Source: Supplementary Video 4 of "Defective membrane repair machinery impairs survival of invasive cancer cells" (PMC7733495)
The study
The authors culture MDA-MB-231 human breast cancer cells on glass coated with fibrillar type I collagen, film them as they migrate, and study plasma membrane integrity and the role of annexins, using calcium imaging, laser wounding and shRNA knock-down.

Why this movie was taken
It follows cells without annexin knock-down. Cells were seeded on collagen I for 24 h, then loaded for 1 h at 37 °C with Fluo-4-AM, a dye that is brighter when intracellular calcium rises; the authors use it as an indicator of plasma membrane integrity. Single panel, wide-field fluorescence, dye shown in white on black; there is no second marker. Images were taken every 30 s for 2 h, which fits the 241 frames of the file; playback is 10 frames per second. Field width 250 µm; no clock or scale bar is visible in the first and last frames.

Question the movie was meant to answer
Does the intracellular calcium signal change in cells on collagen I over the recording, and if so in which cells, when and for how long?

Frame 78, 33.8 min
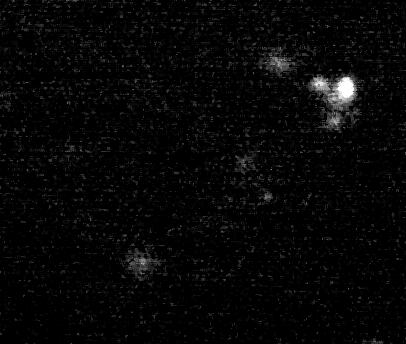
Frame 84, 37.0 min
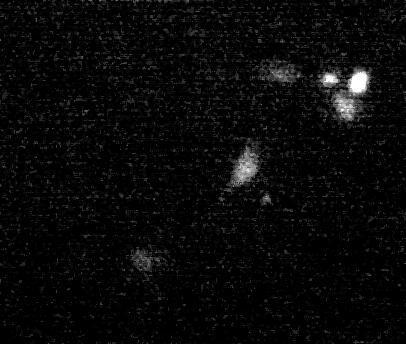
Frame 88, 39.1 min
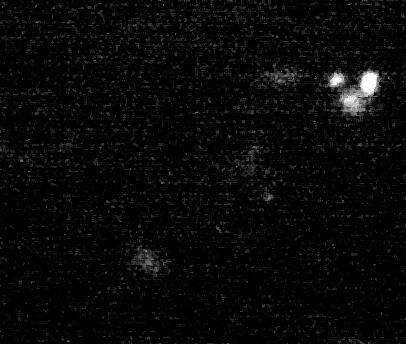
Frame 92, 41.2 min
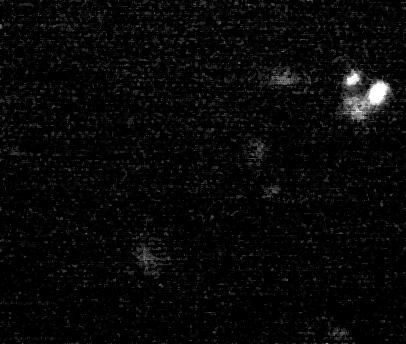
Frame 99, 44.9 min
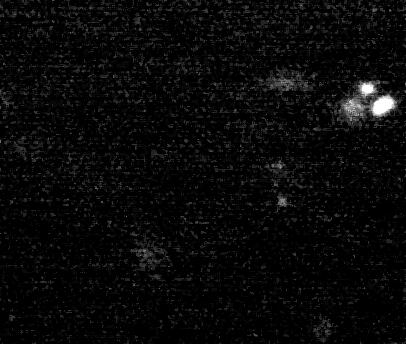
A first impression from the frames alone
Whole-cell calcium pulse seen in one frame, followed 2-3 min later by gathering of the stretched cell. Seen: the cell is barely visible at 36.5 min, bright over a tapered body about 30 µm long at 37.0 min, and almost invisible again at 37.5 min. The other cells do not brighten. The faint, stretched body then gathers into a rounder one by about 40 min. Known: small tears can reseal within tens of seconds, and channel opening or store release can also give brief pulses. Inference: the pulse fits a very small tear or, at least as well, a channel or store event in a cell under strain, and the later contraction may or may not be caused by it. A whole-cell rise that clears within about one sampling interval is at the fast end of what this recording can resolve, so similar events may be common but mostly missed.

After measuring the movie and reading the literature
One-frame calcium flash in a migrating cancer cell
A crawling breast cancer cell lights up with calcium for a single movie frame and pulls itself together five frames later; the authors already show and plot this flash as a membrane tear, but the film cannot tell a tear from ordinary calcium signalling, and one of the two times this cell pulled itself together had no flash before it.

The flash is real, but it is one event in one cell. In frame 84 the central cell rises 5.15-fold over its neighbouring frames, about 22 standard deviations, and is back at its former level in the next frame; none of four other objects changes comparably. It has the outline of the whole body, about 28 by 16 µm, and is unsaturated. It is the strongest one-frame event in the file, though not the only calcium event: a lower-left pair is bright in frames 30-34, and a lower-left cell brightens weakly in frame 156. Because the background is clipped to black, the true relative rise is smaller.

The gathering is also real. Between frames 88 and 89 the cell shifts 10.8 µm, the largest of 95 steps, and the small spot beside it moves about 5.5 µm while distant cells stay put. This looks like release of an adhered rear (inference).

The link between the two did not hold up when counted. The central cell compacts twice in 96 frames: once after the flash and once, by nearly the same amount, with no flash. Its second-largest jump also lacks a new flash. The lower-left pair flashes and does not compact afterwards. Chance alone would give such an order in roughly one case in eight (estimate). Ordinary stop-and-go migration is enough.

What caused the flash is untested here: there is no impermeant dye, calcium-free medium or blocker. Laser holes in MCF7 cells close in about 6 s and calcium clears with a time near 45 s, so a small tear fits. The line also shows spontaneous voltage events linked to calcium-activated channels. The level before and after is the same, which is weak evidence against leakage. I hold channel or store (50%) and tear (45%) almost equal. The first reader's caution about the cause was right.

The source paper already displays this event, as the green arrow and the single-point spike of Fig. 3, and states rupture as the cause. The later drop of that trace coincides with the jump and is not discussed in what I read. A timing conflict remains: Methods give 30 s per frame, which puts frame 84 at 41.5 min, yet the figure says 85. If the Methods are right, the quoted 1-2 min recovery is nearer 0.5-1 min; the phase images favour this only by eye.

Video 8, the only other Fluo-4 movie, shows repeated flashing after annexin knock-down, which the authors do not read as repeated tearing. Overall: a true observation, already published, with an unproven cause.

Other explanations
(1) Small tear resealed within one interval, about 45%. For: laser holes in MCF7 close in about 5-7 s and calcium clears with a pump time of about 45 +/- 30-39 s, so a 30 s pulse fits the fast side and a 60 s interval fits easily; the authors find membrane fragments behind cells on collagen (Fig. 2). Against: no impermeant dye here; FM1-43 entry in their laser assay lasts about 80 s, though for a wound they suppose larger.
(2) Lamp, spliced frame, focus or passing object, under 5%: unchanged neighbours, empty discs and the persisting small spot speak against.
(3) The pulse causes the gathering, about 10%. For: order, and the largest step of the track comes 5 frames after the pulse. Against: counts above; with 2 compactions in 96 frames, one falling within 6 frames of a given pulse by chance has a probability of roughly 12% (my estimate).
(4) Stage jump at frame 89: rejected.

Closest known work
PMC7733495 (source, opened): the same event in the same movie, read as tear and repair. Left as new: only the order of pulse and later gathering, n = 1, with counts against a link, and the time-axis conflict. PMC7895973 (opened): laser holes in MCF7 with calcium imaging; same kind of transient, but with known wound and fast sampling. PMC9652252 (opened): spontaneous voltage blinks in MDA-MB-231; voltage, not calcium. PMC7029045 (abstract only): transient membrane disruptions in corneal keratocytes raise calcium also in neighbours; here neighbours stay quiet. PMC6491720 (abstract only): annexin A7 and repair in invasive breast cancer cells after injury.

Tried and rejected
Lamp flash, duplicate frame; saturation of the cell; stage jump at frame 89; dye loss after the pulse as a sign of a tear (none, but weak test); pulse-to-compaction link by counting in two tracks (1 of 2 pulse episodes followed by compaction, 1 of 2 compactions in the central cell preceded by a pulse). The compaction count uses dim outlines with 2-3.4 µm noise and only two tracks, one of them a touching pair. Frame 156 was found by the tracker and not by the one-frame detector's top list, so weak pulses can be missed. Searches for calcium pulses before rear retraction found no direct match; titles and abstracts only.

